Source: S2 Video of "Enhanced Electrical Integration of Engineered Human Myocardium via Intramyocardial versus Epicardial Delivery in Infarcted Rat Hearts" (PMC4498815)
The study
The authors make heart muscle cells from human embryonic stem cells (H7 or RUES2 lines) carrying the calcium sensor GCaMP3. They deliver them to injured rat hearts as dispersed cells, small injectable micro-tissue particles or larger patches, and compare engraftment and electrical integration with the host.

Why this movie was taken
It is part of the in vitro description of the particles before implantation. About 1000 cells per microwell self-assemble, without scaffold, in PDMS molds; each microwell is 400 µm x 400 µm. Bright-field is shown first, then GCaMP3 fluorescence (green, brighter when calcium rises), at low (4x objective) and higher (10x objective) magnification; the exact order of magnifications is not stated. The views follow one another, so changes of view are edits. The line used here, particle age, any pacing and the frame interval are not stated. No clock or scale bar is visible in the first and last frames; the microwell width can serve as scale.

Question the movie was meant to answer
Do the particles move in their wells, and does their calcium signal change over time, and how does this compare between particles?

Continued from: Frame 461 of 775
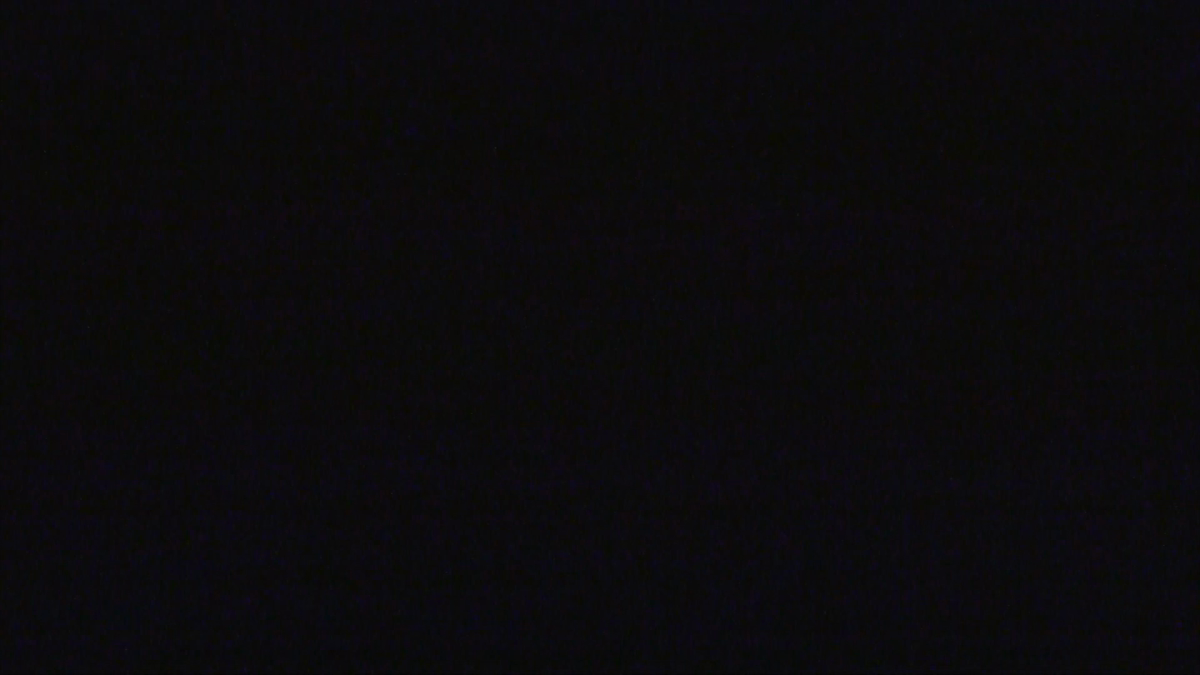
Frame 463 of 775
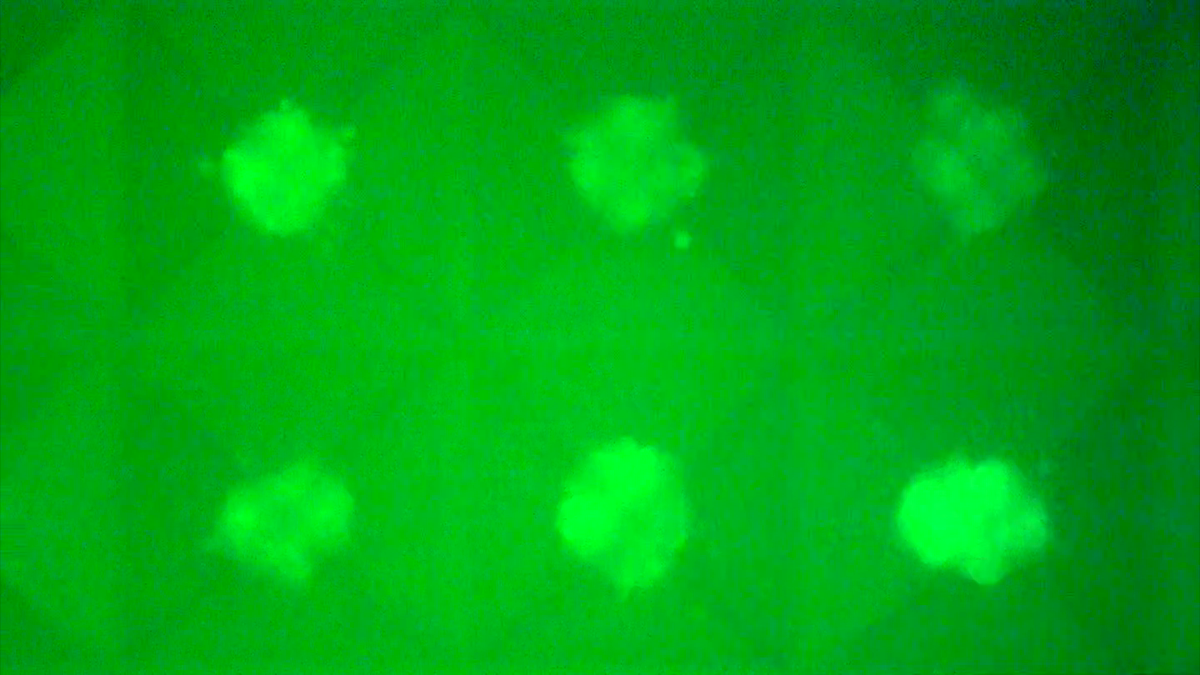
The cardiomyocyte micro-tissues now show GCaMP3 fluorescence, and all six differ in brightness. Their shared appearance is not a synchronous calcium transient: the surrounding medium and mold light up too, so excitation light or exposure has come on. The preceding darkness therefore said nothing about calcium.

The lower right particle is brightest, with part of it near saturation, and the upper right is dimmest. Illumination falls off toward that side, which may dim the upper one but cannot explain its bright neighbour below. The neighbours may be caught at different phases of separate calcium cycles, or they may differ in sensor expression, cardiomyocyte content or resting calcium; only change over time can tell. Brightness is also patchy within particles, probably from uneven thickness or expression.

Well spacing and particle shapes match the bright-field view, so these are probably the same tissues. Few loose bodies glow, one clearly below the upper middle particle, so many others may be debris or dead cells that have lost the sensor.

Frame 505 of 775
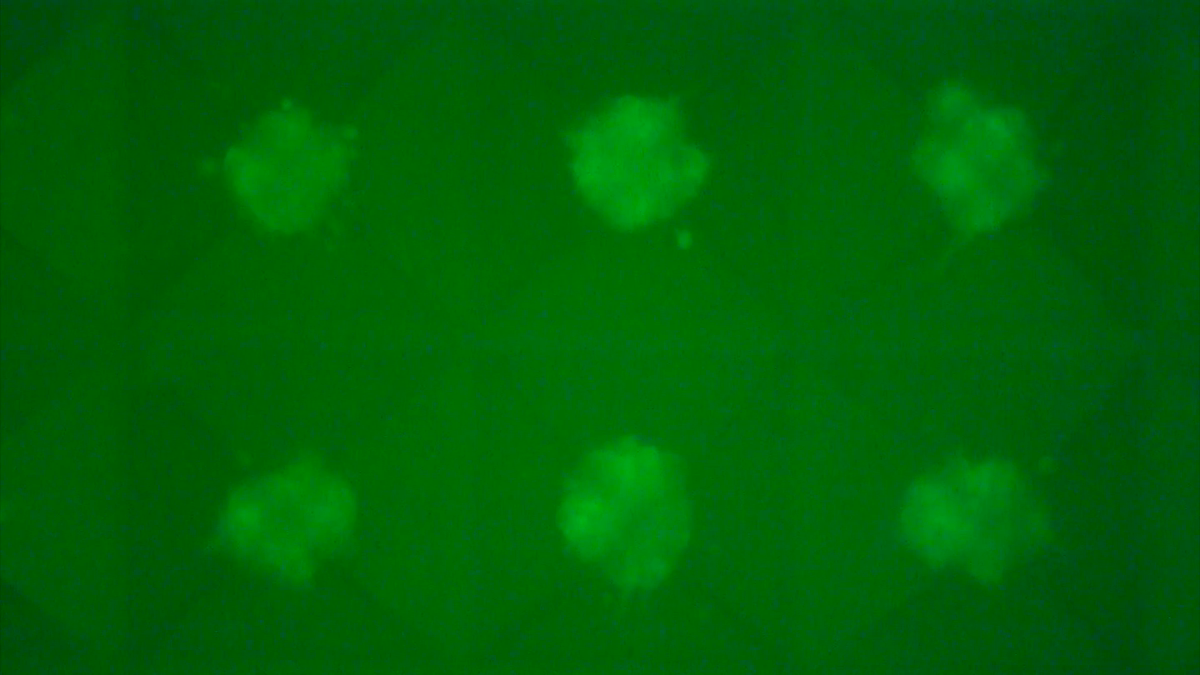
The micro-tissues cycle calcium, and they do so out of step, as their contractions did. The lower right particle starts high and is clearly decaying by frame 477. As it falls, the upper right one brightens from about 473, peaks near 483 and fades, and the upper middle one follows, peaking near 493. The upper left only declines, as if finishing an earlier transient. These opposite changes stand out against a fading background, so they are real transients; the lower left and lower middle mostly follow that shared dimming. The brightness differences I noted at 463 were therefore largely calcium phase, since the six are now much more alike.

The upper right particle brightens across its whole body, including a thin strand at its lower tip, which suggests its cells are electrically coupled, probably by gap junctions. Neighbours lack such contact, so each probably follows its own pacemaking cells. At video rate, each transient would last about a second, similar to the bright-field contractions.

The fluorescent outlines are too soft, and change too much in brightness, to show movement of less than a micrometre, so this view cannot tell whether each transient drives a beat.

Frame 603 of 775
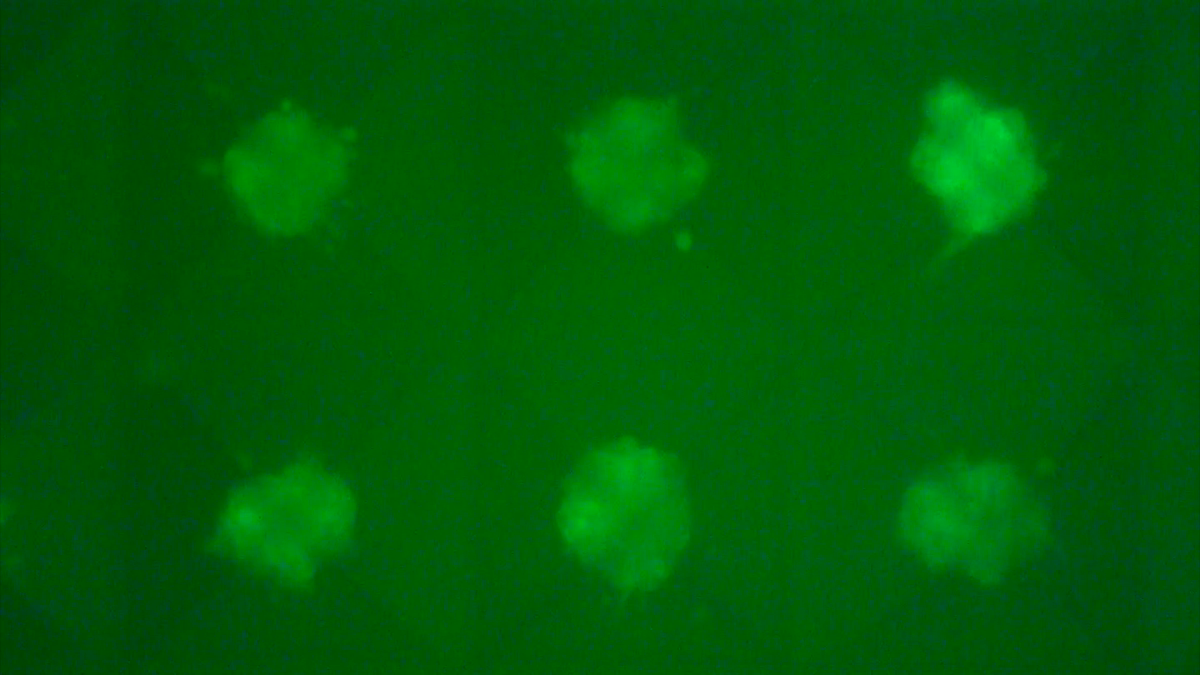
All six micro-tissues have now shown calcium transients, each brief and followed by a rest. The upper left particle peaks near frame 525, the lower left near 534, the lower middle near 565, the lower right near 571, and the upper right is bright now. The lower left and lower middle ones, which had mostly followed the shared dimming, were therefore between transients, not inactive. Within the particles that peak at 525–571, all sampled regions reach half their rise within about one frame of each other, which fits strong internal coupling.

Each signal largely returns to baseline within about 16–33 frames, as calcium is presumably pumped back into the sarcoplasmic reticulum or exported. The upper right particle starts its second transient near 587, about 114 frames after its first, the same as the interval between its two bright-field beats. Calcium and contraction therefore probably follow one slow pacemaker.

The recording is cut near 596: the lower left particle jumps into the middle of a decaying transient in one step, whereas a real rise takes about ten frames, and the background and position of the field change too. An unknown time is missing, so intervals that span this point cannot be trusted.

The lower middle and lower right transients overlap, about six frames apart, although the lower middle was quiet when the latter was bright at 463. Chance overlap fits better than coupling or shared pacing.

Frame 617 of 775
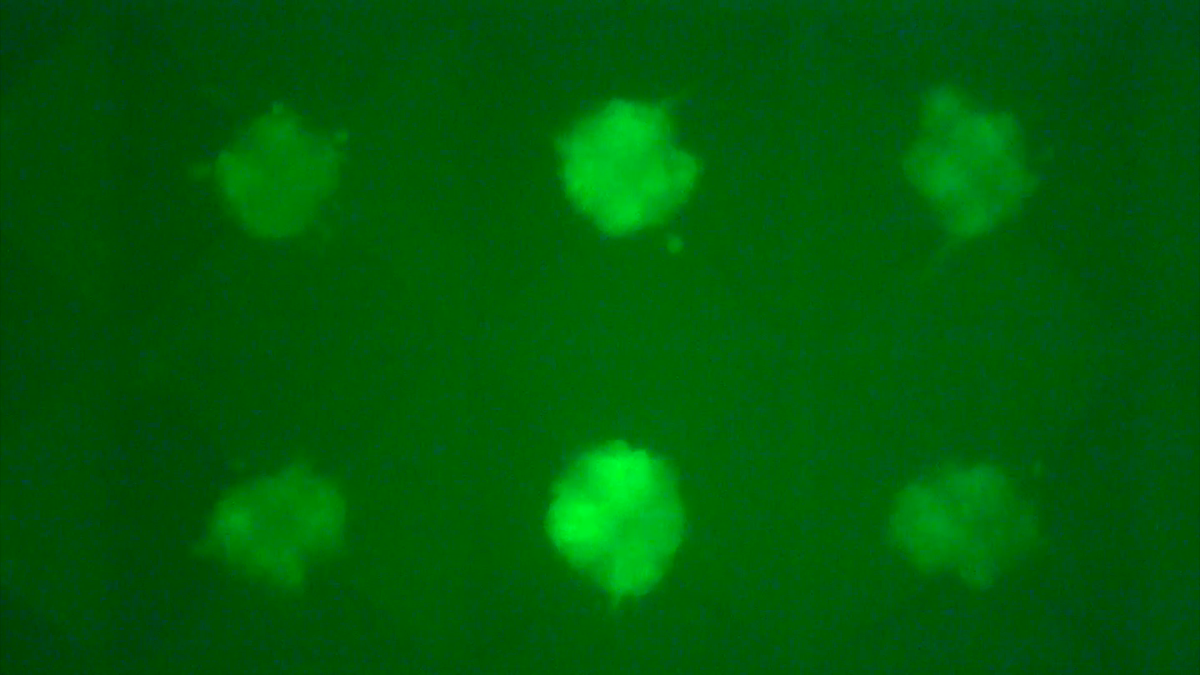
The upper and lower middle micro-tissues fire together while the upper right one recovers. Both are at rest at frame 605, brighten throughout by 608, and stay near their peak from 612 to 617. This rise, about 0.2–0.3 s at ordinary video rate, fits rapid calcium entry spread by internal coupling. The lower middle particle's brightest lobes already stood out at rest, so they probably reflect sensor level or thickness.

The shared onset need not mean coupling, since the lower middle particle stayed quiet during the upper middle's transient near 493 and fired alone near 565. How long either rested before this beat is unknown, because the cut near 596 removed time. The upper middle again follows the upper right within about 10–20 frames, as it also did in their bright-field beats near 405–414; similar slow rhythms could preserve that order without contact.

The loose cell beside the upper middle particle does not brighten with it, so it is probably uncoupled or not a responsive cardiomyocyte. All the tissues shift together, which is field drift, not contraction.

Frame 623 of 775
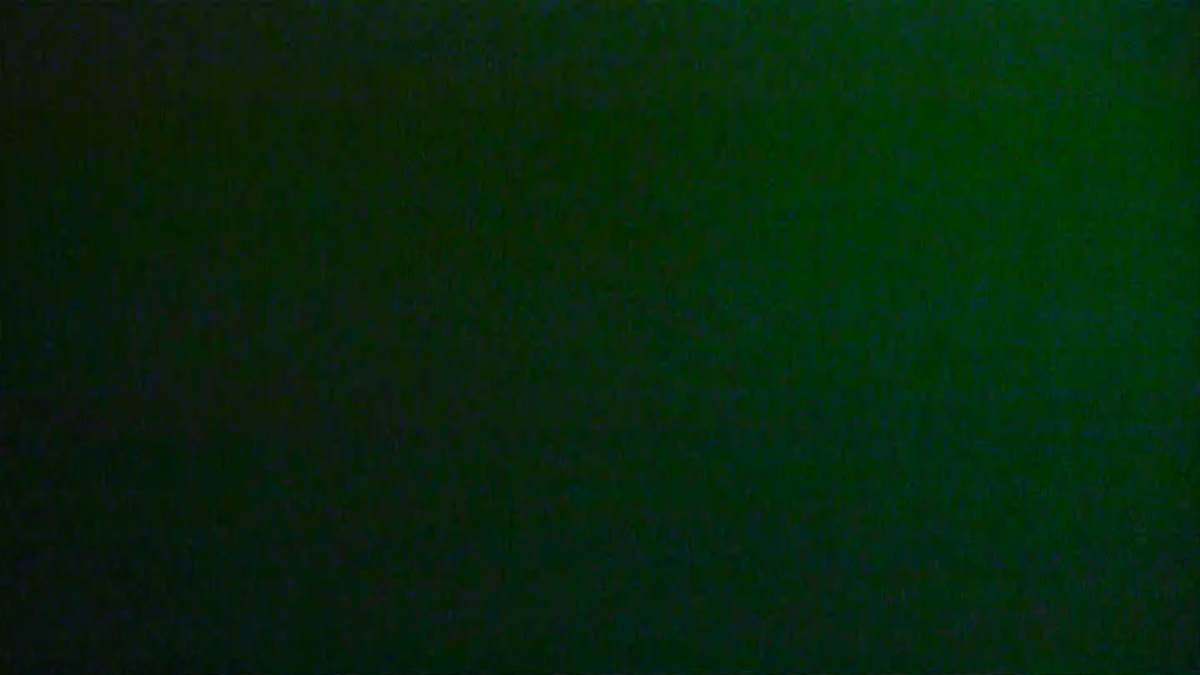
The upper and lower middle micro-tissues are still in their shared calcium transient when the view is lost: at 619 both outshine their neighbours despite the blur. Their decay is therefore not recorded, and the coincidence cannot be tested over another cycle. The slanted, stretched tissue outlines are not contraction, because all the particles slide the same way and the lower row is displaced further, as when a camera reads a moving scene line by line.

The shift briefly exposes particles in the next wells, and the lower one glows clearly above the resting tissues. It may be in a transient or simply express more GCaMP3; one moment cannot separate these.

The darkness that follows is not falling calcium, since the glow of medium and mold disappears too within a few frames, leaving a faint glow at one side. This probably is another objective change, perhaps back to 4x, which would let rhythms be compared across many more wells.

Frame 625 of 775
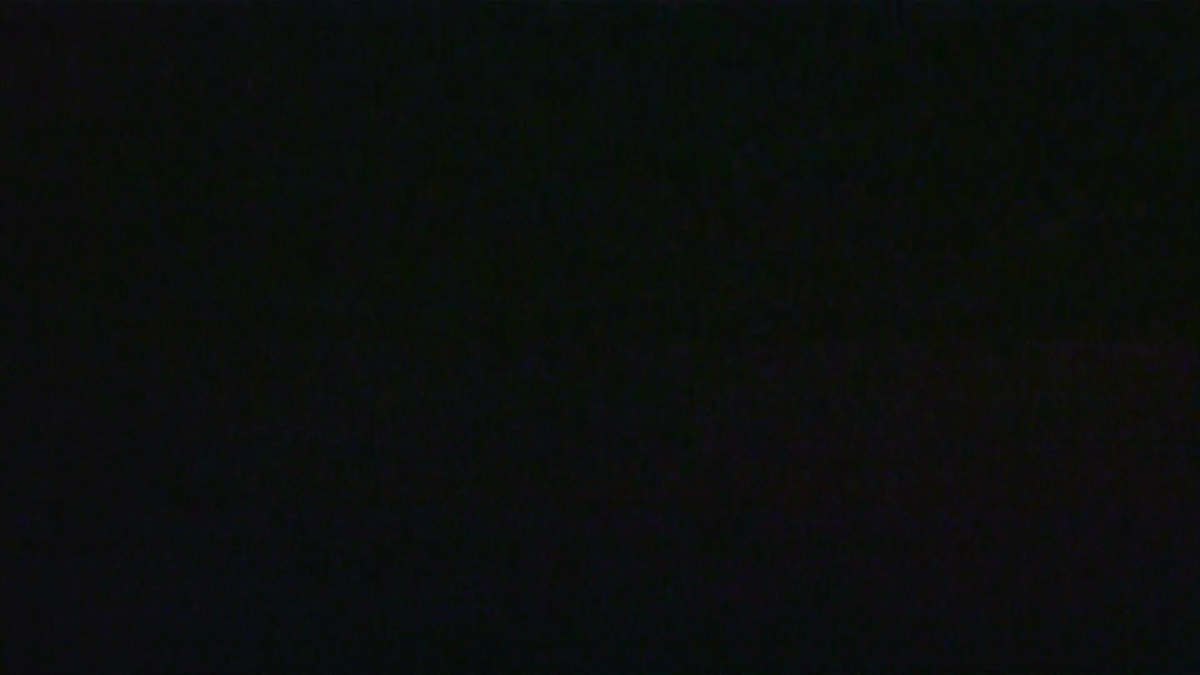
The micro-tissues send no readable signal here, so this interval says nothing about their calcium. The residual glow vanishes between one frame and the next, leaving only camera noise with no particle or well outline even when brightened. No cellular process explains that: their GCaMP3 signals took about 16–33 frames to return to baseline, and even resting particles stayed visible above the medium under this excitation. The light path is evidently blocked, consistent with the objective change I suggested.

The cardiomyocytes are probably still cycling calcium unseen. If the upper right particle kept its interval of about 114 frames, its next transient would peak near frame 713. That is a weak prediction, because the bright-field beats of other particles changed interval from one cycle to the next, and it can be checked only if the same well returns to view and no time is removed.

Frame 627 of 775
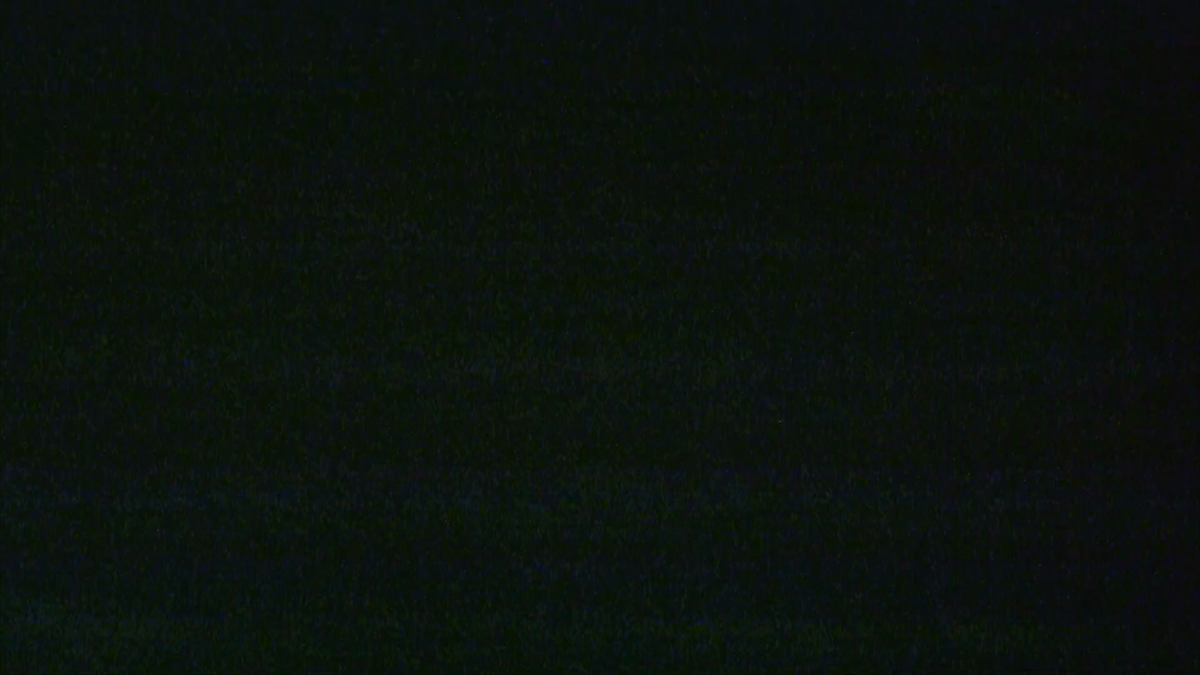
The micro-tissues still give no readable calcium signal, and nothing in these two frames can be assigned to a cell. A very faint, diffuse glow has returned across most of the field, weakest at one edge, but even when brightened it holds no particle, strand or well outline. A calcium transient would light discrete bodies about half a well wide, each at its own moment, so this haze is more likely excitation light or background fluorescence starting to reach the camera, or a rise in camera gain.

If the light path is reopening, the objective change I suggested is probably nearing its end. The first brightening of the tissues should then not be read as a synchronous calcium rise, as the onset at 463 showed. Only particles that later brighten and fade against their neighbours will show whether the out-of-step cycling continues.

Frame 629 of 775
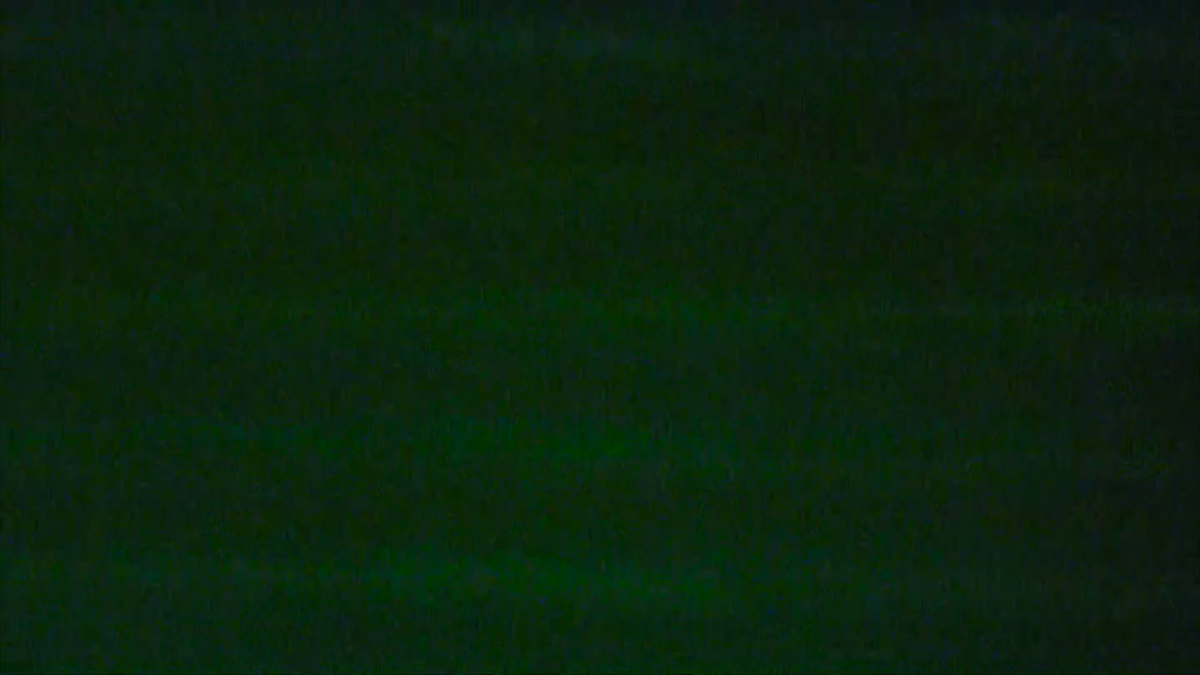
The micro-tissues are probably beginning to send signal again, but only as streaks, so no calcium transient can be assigned to any one particle. The glow strengthens abruptly and contains faint parallel bands about one well apart at the scale of the first, low-magnification view. They therefore probably represent rows of GCaMP3-expressing particles, smeared along each row by defocus or movement as the objective swings into place. This supports my guess of a return to 4x, though camera banding could look similar.

The brightening is too abrupt and too widespread to be calcium entering the cells: the rise I followed in single particles took about ten frames and stayed within each tissue, whereas here the spaces between the bands brighten too. Differences in brightness along a band could reflect calcium phase, sensor expression or uneven illumination. Rhythms can be compared only once separate particles resolve.

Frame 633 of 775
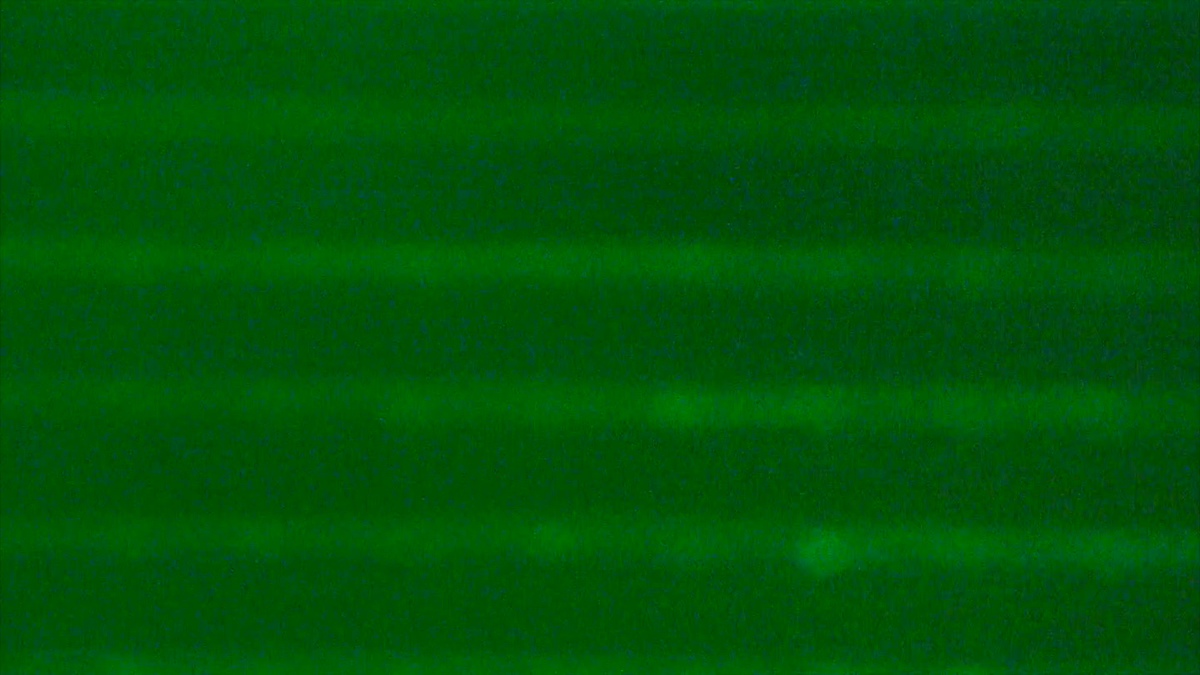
The GCaMP3-expressing micro-tissues are starting to separate into individual bodies, but their calcium still cannot be followed. The bands strengthen and show brighter knots along the rows, and the rows lie one well apart at the scale of the low-magnification view. That match makes camera banding unlikely and strongly supports a return to 4x with rows of particles smeared along their length.

One particle in a lower row stands out as a compact body about 140 µm across, near the size of the tissues seen earlier. It may be in a calcium transient, carry more sensor or simply be less smeared than its neighbours, and it does not visibly change between 632 and 633. The general brightening includes the spaces between rows, so it is returning light or exposure, not a synchronous calcium rise. Rhythms across this larger group remain untested until the particles hold still.

